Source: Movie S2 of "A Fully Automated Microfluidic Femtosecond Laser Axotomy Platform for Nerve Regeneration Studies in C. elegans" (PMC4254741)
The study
The authors build a microfluidic chip and image-processing software meant to trap living C. elegans one at a time and aim a femtosecond laser at a single axon without an operator, and test how it performs.

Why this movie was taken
It shows the computer-controlled imaging and laser part of the procedure on one trapped worm. Worms are L4 larvae of strain SK4005 (zdIs5, Pmec-4::gfp), with GFP in the six touch receptor neurons, held against the cover glass by a pressurised membrane. The intended target is the axon of an ALM neuron (left or right); AVM may also be in view. Grey-scale widefield fluorescence, 63x, NA 1.4 oil objective, full camera field 143 × 107 µm; bright is GFP. Stage, piezo and focus movements can shift or blur the view. The laser (802 nm, 1 kHz) is delivered through the same objective. Described as real time; no clock or scale bar in the two frames seen. Title card and explanatory labels and circles are added.

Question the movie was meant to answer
Can the software find and target the chosen neuron by itself, and what does the axon look like before and after the laser is fired?

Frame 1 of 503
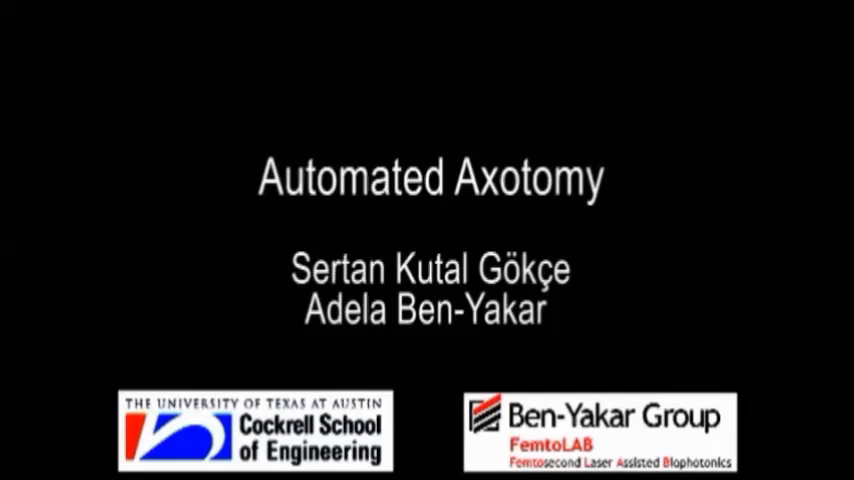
The system is the touch receptor circuit of a living L4 C. elegans. Six mechanosensory neurons (ALML/R, AVM, PVM, PLML/R) express GFP from the mec-4 promoter, which normally drives a subunit of their touch-gated sodium channel. GFP fills the cytoplasm, so it outlines soma and axon alike. Each ALM soma lies laterally in the mid-anterior body and sends one long axon toward the head, just beneath the cuticle and embedded in hypodermis. Bundled microtubules support that axon and carry cargo along it; gentle touch opens its channels, and the neuron signals through gap junctions and synapses to the interneurons that make the worm back away.

The experiment will probe whether software can find one ALM axon and sever it. In other work, tightly focused femtosecond pulses ionise a sub-micrometre volume and cut the axon with little collateral damage; the stumps then retract, and calcium entry and DLK-1 signalling can launch regrowth over hours. A true cut should leave a lasting gap, whereas bleaching alone could refill as GFP diffuses along an intact axon.

No worm is visible yet: this frame is only a title card, so it gives no evidence of the neuron's position or health, and the intact-axon baseline must come from later frames.

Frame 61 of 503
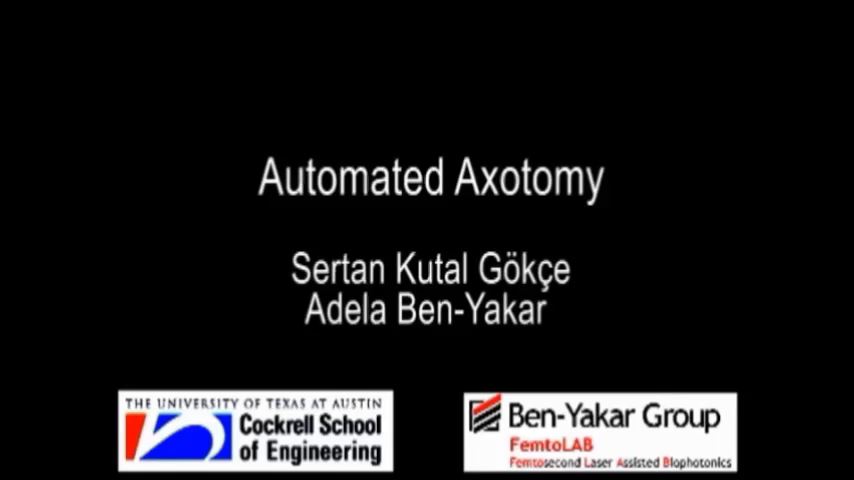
The worm and its touch receptor neurons have still not appeared: the title card is unchanged since the first frame, so this interval says nothing about the ALM axon, its GFP level or its response to being held. The intact-axon baseline is still to come, and the time spent on the card should not be counted as time the neuron spent in the trap or under illumination.

When the animal does appear, the first thing to judge is whether the axon runs as a smooth, continuous GFP-filled process from its soma. Beading or breaks already present before the laser fires would suggest that the neuron was stressed, perhaps by compression under the membrane, or that part of the axon lies out of focus, and either would weaken any later claim that a gap was made by the laser.

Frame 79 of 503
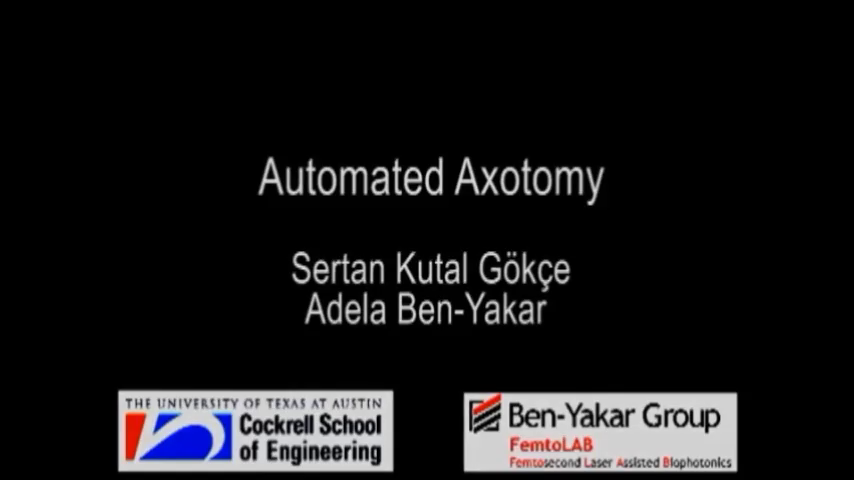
The touch receptor neurons are still out of view, so this interval adds nothing about the ALM axon or how it tolerates the trap. The title card has only begun to dim, evidently an edited fade toward the recording; this is not GFP bleaching or any loss of signal from the worm.

Because the movie is cut in this way, the first view of the animal will probably show a neuron already held under the membrane, with an unknown history of compression and illumination. The soma's GFP level at that moment should therefore serve as the internal reference: if the laser later darkens only a short stretch of axon while the soma and the neighbouring axon keep their brightness, local damage or local bleaching is the likelier cause, whereas dimming of the whole cell would point to focus drift or general bleaching.

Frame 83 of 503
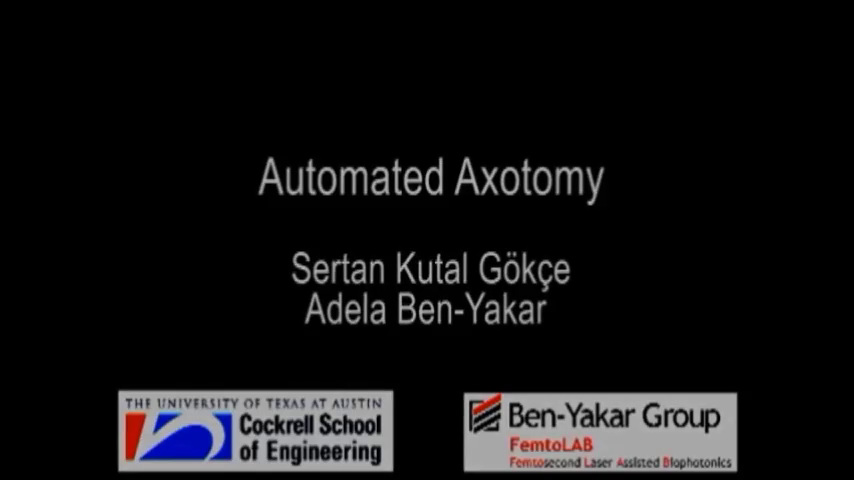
The touch receptor neurons have still not come into view: the title card has merely faded a little further, so these few frames carry no information about the ALM axon, its GFP or the worm's condition in the trap. The continuing dimming supports the earlier reading that this is an edited transition and not a change in the animal.

The state of the neuron before the laser fires therefore remains unknown, and the first fluorescent frames must supply it: which neuron is held within reach of the objective, and whether its axon can be followed without a break from the soma.

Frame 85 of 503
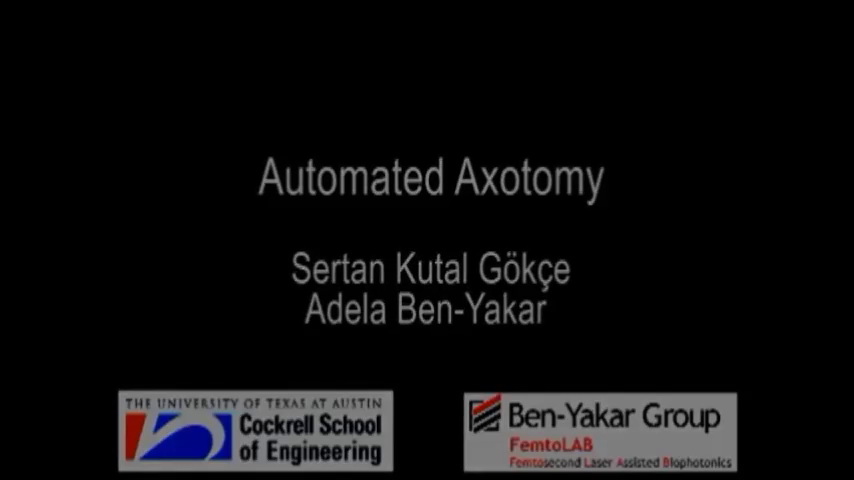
The worm and its touch receptor neurons are still not in view: over these two frames the title card only fades further, so nothing has been learned about the ALM axon, its GFP level or its response to the membrane. The fade dims the whole card evenly, as an edit would, and says nothing about fluorescence in the animal.

The pre-laser baseline is therefore still missing. Once the recording opens, a bright soma with a single thin process running from it toward the head would fit ALM, whereas AVM, in other work, sends its process first to the ventral cord and then forward. That difference in route will probably be the best evidence of whether the software has settled on the intended neuron.

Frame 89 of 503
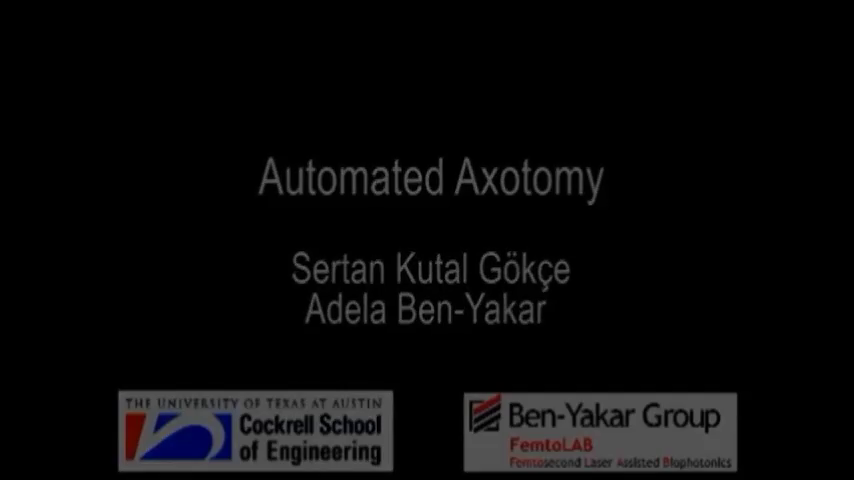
The touch receptor neurons remain out of view: the title card only fades further and no worm shows through it, so this interval gives no evidence about the ALM axon, its GFP level or its state under the membrane. The fading is still an edit between card and recording, not a change in the animal.

The neuron's baseline before the laser fires is therefore still missing, and nothing yet tests whether the software can find its target.

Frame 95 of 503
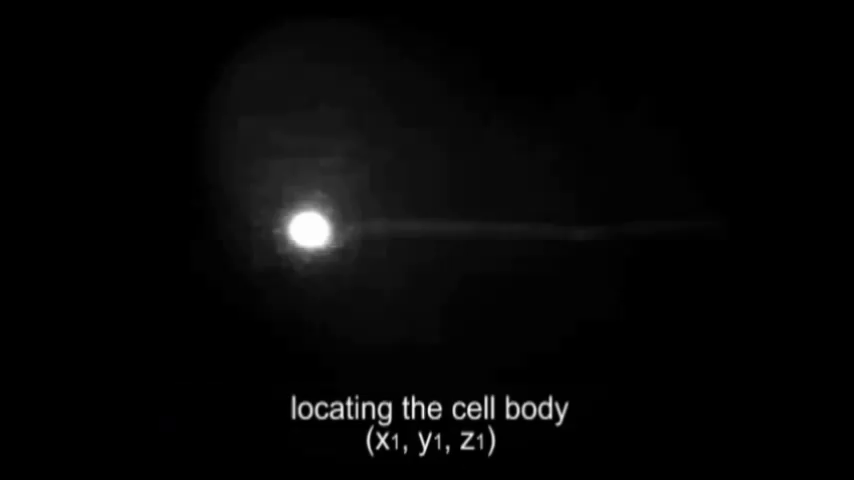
A single touch receptor neuron is now in view, held alive and intact as far as this focus allows: a GFP-filled soma sends one long, nearly straight process away from it, presumably toward the head. The unbranched lateral course fits ALM, and no second soma is visible, but without body landmarks AVM is not firmly excluded. The soma far outshines the axon because it is a thick volume of cytoplasm full of GFP, while the axon is a very thin tube; that contrast is probably what makes the soma an easy first landmark for the software, which the caption says is locating it.

The axon is faint and blurred, sharper in a short mid-stretch and fading at its far end, most likely because it leaves the focal plane. No clear break is seen, but fine beading could not be judged. The soma looks saturated, so my earlier plan to use it as a brightness reference is weak; neighbouring axon will serve better.

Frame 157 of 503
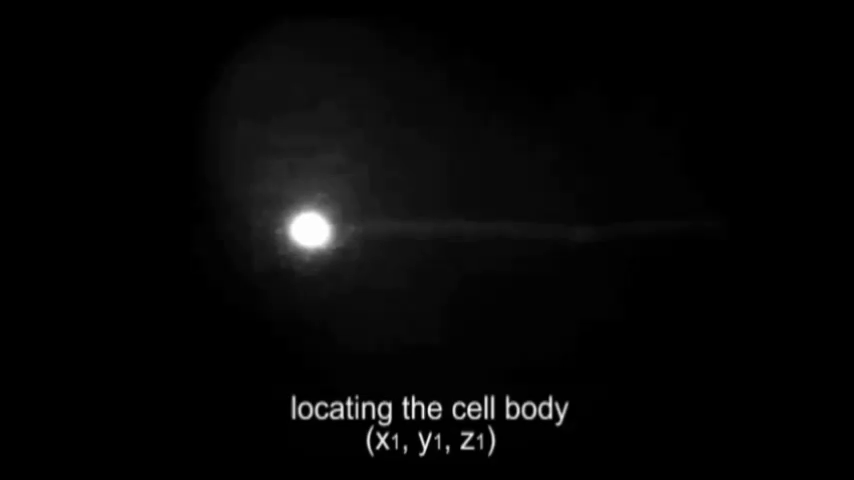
The neuron stays in place and keeps its form: the soma and the course of the axon do not shift, so the membrane is holding this stretch of body wall still against any muscle contraction, if the view is live and not a held image. That stillness lets a soma position remain valid for aiming at the axon.

The axon becomes slightly fainter, by about a fifth from near the soma out to the kink, mostly early in the interval, while its already faint far end hardly changes; no gap opens. A slight focus change is the likeliest cause, with video compression or mild GFP bleaching also possible; the saturated soma cannot separate them. Damage is less likely, because there is no local break, swelling or retraction.

In other work, touch channels respond mainly when force starts or stops and adapt to steady pressure, so the held neuron is probably fairly quiet, though GFP does not report its activity.

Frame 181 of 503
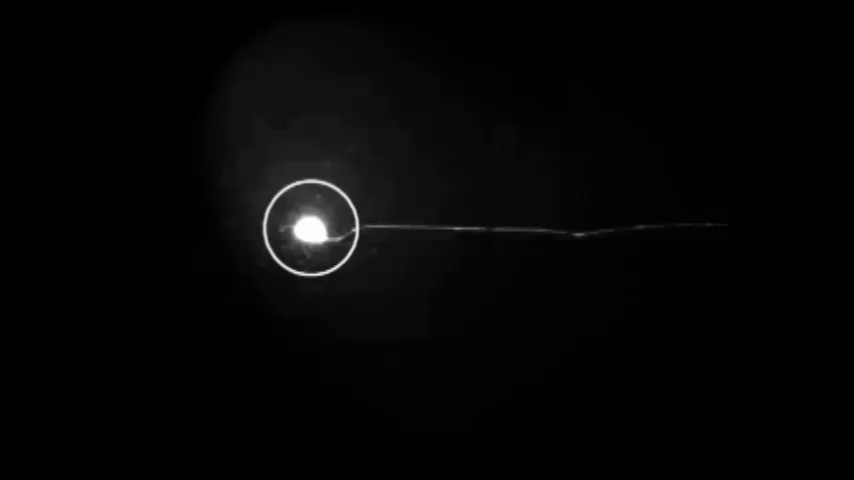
The software appears to have found its landmark: a ring is drawn round the soma while it is still a blurred, glaring disc, and only afterwards does the neuron come into focus. In one step the soma shrinks to a compact body and the axon turns from a faint haze into a thin, sharp process on the same course. GFP could not refill a process this evenly so fast, so the focal plane has reached the axon; this makes bleaching or damage unlikely as the cause of the earlier fading.

The axon leaves one side of the soma, bends, and then runs nearly straight, with a slight kink further out. A faint spot or stub opposite the axon could be a second process or glare; it does not help to identify ALM, since in other work nearly all wild-type ALM cells carry a single anterior process (PMC8017444).

Before any visible laser effect, the axon already has uneven brightness and a short dark interruption in its mid-stretch, plus a dim spot near the soma. They could be thin or slightly out-of-focus stretches, or compression, so a later gap must be compared with these places.

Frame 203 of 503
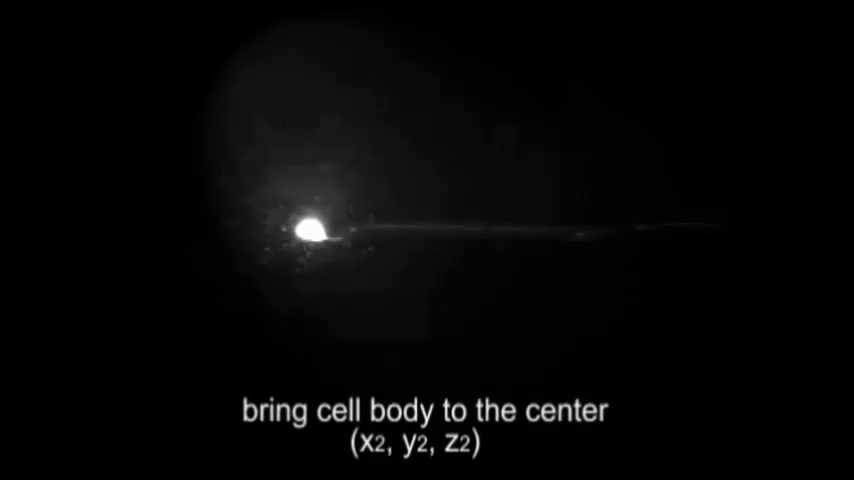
The neuron has not moved or lost its axon; the focal plane has shifted to a different depth, and this shows how the cell lies in the body wall. The soma and the first short piece of its process keep a crisp edge, while the long middle stretch of axon blurs into a broad haze along the same course. The most distal part stays somewhat thinner, so the axon probably curves gently in depth, as a process lying against a rounded body wall would. The even blurring argues against a cut or beading.

Small bright granules become clearer around the soma. They are probably autofluorescent granules in the intestine or hypodermis; if intestinal, the plane has moved deeper. One lies where a stub seemed to stand opposite the axon, which now looks more like a dot than a second process.

The caption announces centring, but the soma has not yet shifted.

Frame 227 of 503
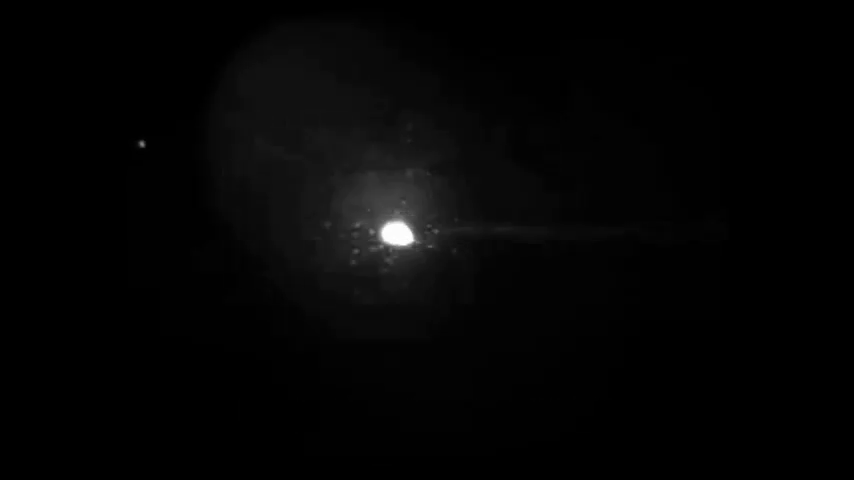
The neuron has been carried as a passenger with the worm's body: the stage has brought its soma near the centre, and nothing suggests that the cell or a muscle made the move. For a moment the soma appears twice, joined by a smear, because one exposure caught it before, during and after the shift; it is one neuron, not two. Soma shape is unchanged and there is no visible rebound afterwards, so the membrane still holds this stretch of body.

The granules keep roughly their arrangement around the soma after the move, which supports their being in the worm's tissue, probably hypodermis or intestine. A small isolated bright spot has entered on the side opposite the axon; it is too small to look like a second soma, and its identity is unclear.

The axon is now only a dim haze. Its thinner distal part has mostly left the field and the rest remains out of focus, so this is not evidence of a cut.

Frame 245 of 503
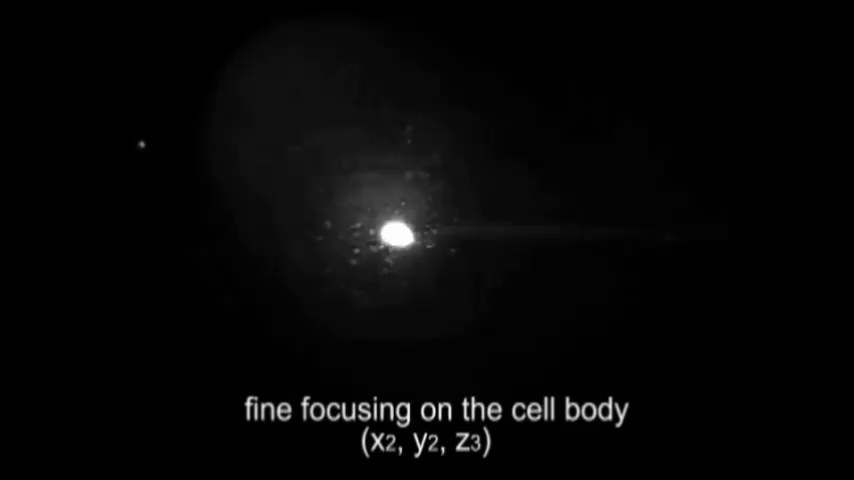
The neuron stays at rest in the trap: its soma keeps the same place after the stage move, and the surrounding granules keep their arrangement, so no muscle contraction is visibly pulling on this stretch of body wall. The caption announces fine focusing, but the soma does not sharpen; its bright outline broadens by only about a tenth at the end of the interval, probably the first small step of the focus search and not growth of the cell.

The soma tapers at one corner into the short, crisp start of its process, while the axon beyond is still a broad, faint haze. This supports the earlier reading that soma and axon lie at different depths. A touch neuron's soma is several micrometres thick, whereas its axon is a fraction of a micrometre wide and, in other work, runs close under the cuticle, so a plane through the soma can easily miss it. Focusing on the soma therefore gives a landmark, but the axon will probably need its own focus. No injury is visible.

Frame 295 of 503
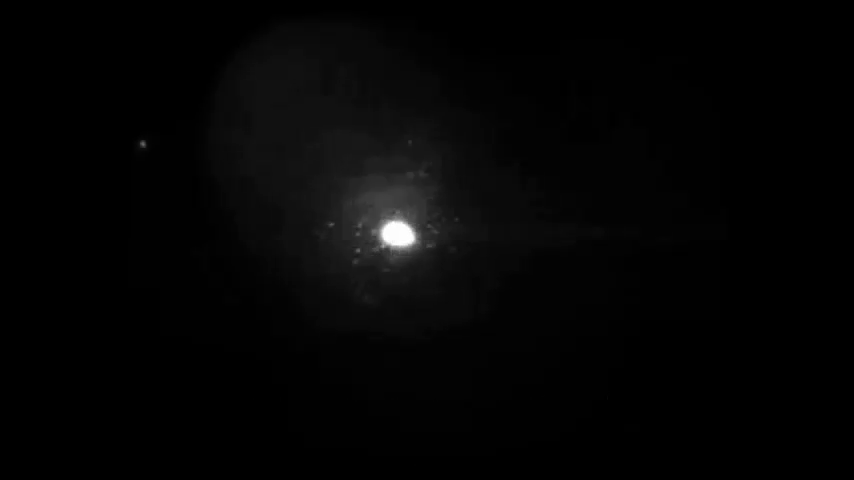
The neuron is unchanged; it is being optically sectioned as the focus search continues. Its soma seems to swell step by step into a round, glaring disc of nearly twice the bright area, then abruptly returns to the same tapered oval in the same place. Osmotic swelling or injury would hardly reverse so quickly and completely, so GFP light spreading from an out-of-focus soma is the better reading. The body wall shows no sideways pull, so the membrane still holds it.

The isolated spot fades as the soma blurs and returns when it sharpens, so the two probably lie at similar depths. The granules stay visible throughout, so they probably occupy a range of depths, as granules in intestine or hypodermis would, although compression may be preserving some of them.

The axon fades further and barely returns, leaving a trace along its former course. Probably the chosen plane suits the soma but lies farther from the axon; bleaching could contribute, but no local break indicates a cut.

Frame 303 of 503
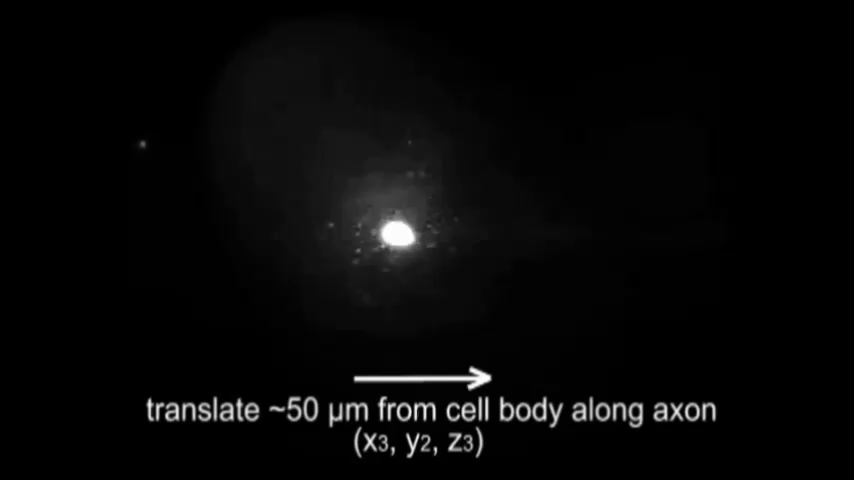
The neuron has not visibly changed: its soma keeps its place and tapered outline, the surrounding granules hold their arrangement, and the axon is now barely traceable along its earlier course. No local gap accompanies that faintness, so it still fits an axon out of focus, perhaps with some compression loss.

The caption announces a move of about 50 µm along the axon, but the worm has not yet been carried there. ALM axons in other work run for several hundred micrometres, so a cut there would leave a substantial stump attached to the soma and most of the axon beyond it. The distance probably also keeps laser damage away from the nucleus, and a fixed distance matters because injury position can influence regrowth. Compared with the coordinates given for the soma, only x changes; y and z keep their values. The software therefore seems to assume a nearly straight axon aligned with the body, and because the axon seems to lie at another depth, it will probably need its own focus after the move.

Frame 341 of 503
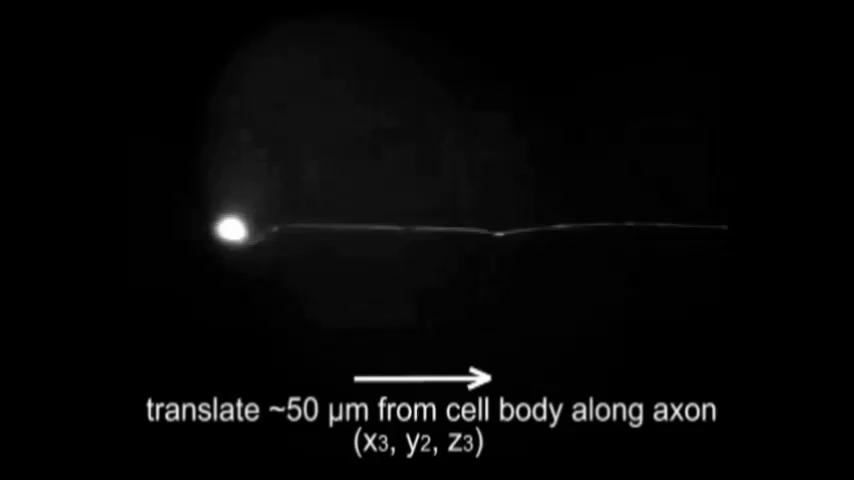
The axon is intact enough to be followed from the soma to the edge of the field, and its reappearance makes bleaching a poor explanation for the earlier fading. The worm is carried abruptly by about 40 µm, so that the soma lies off to one side with roughly 47 µm of axon between it and the field centre. Just after the move the soma and the hook-like start of its process are crisp while the distal axon is faint; then the distal axon sharpens as the soma and hook blur. Cell and axon therefore lie at slightly different depths, and the tissue shows no sideways pull.

The hook, the kink with its bright point and the short dim interruption all persist, so they probably belong to the axon or its course in depth. The interruption lies near the likely target and must not be mistaken for a cut.

The granules around the soma disappear with the move, although they had travelled with the soma in the earlier one. The axon's sudden return suggests that the focal plane also changed, despite a caption that keeps z, so the granules probably lie in tissue outside the axon's plane.

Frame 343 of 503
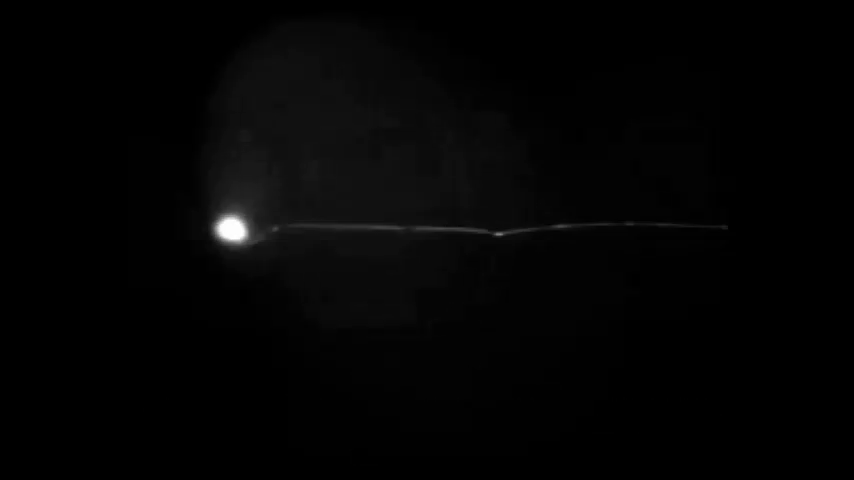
The neuron did not visibly change over these two frames: its soma, the hooked start of the axon and the axon's course all hold their places, and only the caption has gone. No muscle contraction is pulling on this stretch of body wall, so the membrane is keeping the axon still enough to be aimed at, provided the view is live and not a held image.

This is now the clearest pre-laser baseline. The axon's GFP runs from near the soma to the edge of the field, with the short dim interruption and, further out, the kink with its bright point unchanged on either side of the likely target. The interruption could be a thinned stretch or a brief dip out of focus; its steadiness makes flicker unlikely but does not show which. A convincing cut would have to add a new gap, or clearly widen this one, without a change of focus along the neighbouring axon.

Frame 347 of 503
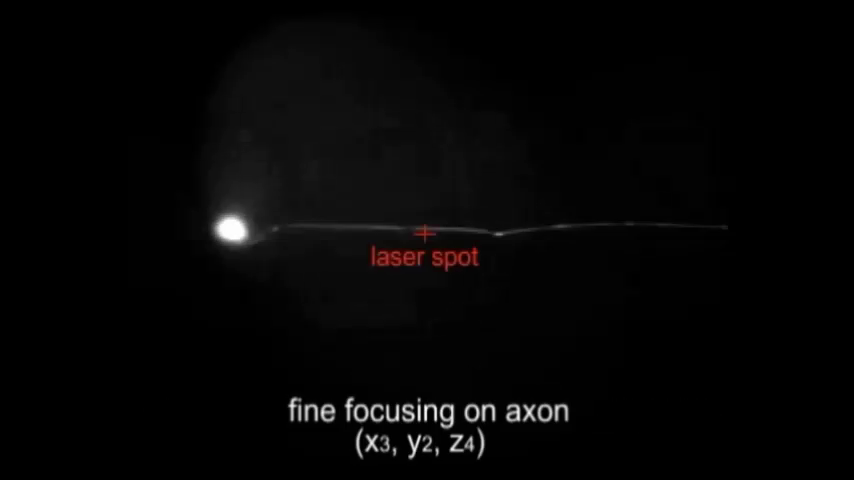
The axon is still uncut and unchanged: its GFP, the short dim interruption and the bright point at the kink all keep their places, so the added laser-spot mark shows where the focus will fall, not that the laser has fired.

The mark does settle where a cut should appear. It lies just beyond the dim interruption on the side away from the soma, about 4 µm from it and roughly 47 µm from the centre of the soma if the picture spans the full camera field, close to the 50 µm announced. A new gap could therefore be told apart from the old one, though the two might merge if the stumps retract.

The mark also sits slightly beside the axon, by about 1.2 µm. The axon is only a fraction of a micrometre wide, and femtosecond surgery in other work is precise to about 1-2 µm (PMC7066168), so firing there would reach neighbouring hypodermis and might only graze or miss the axon. A small sideways correction is probably still needed, besides the fine focusing the caption announces, which has not yet visibly changed the axon's sharpness.

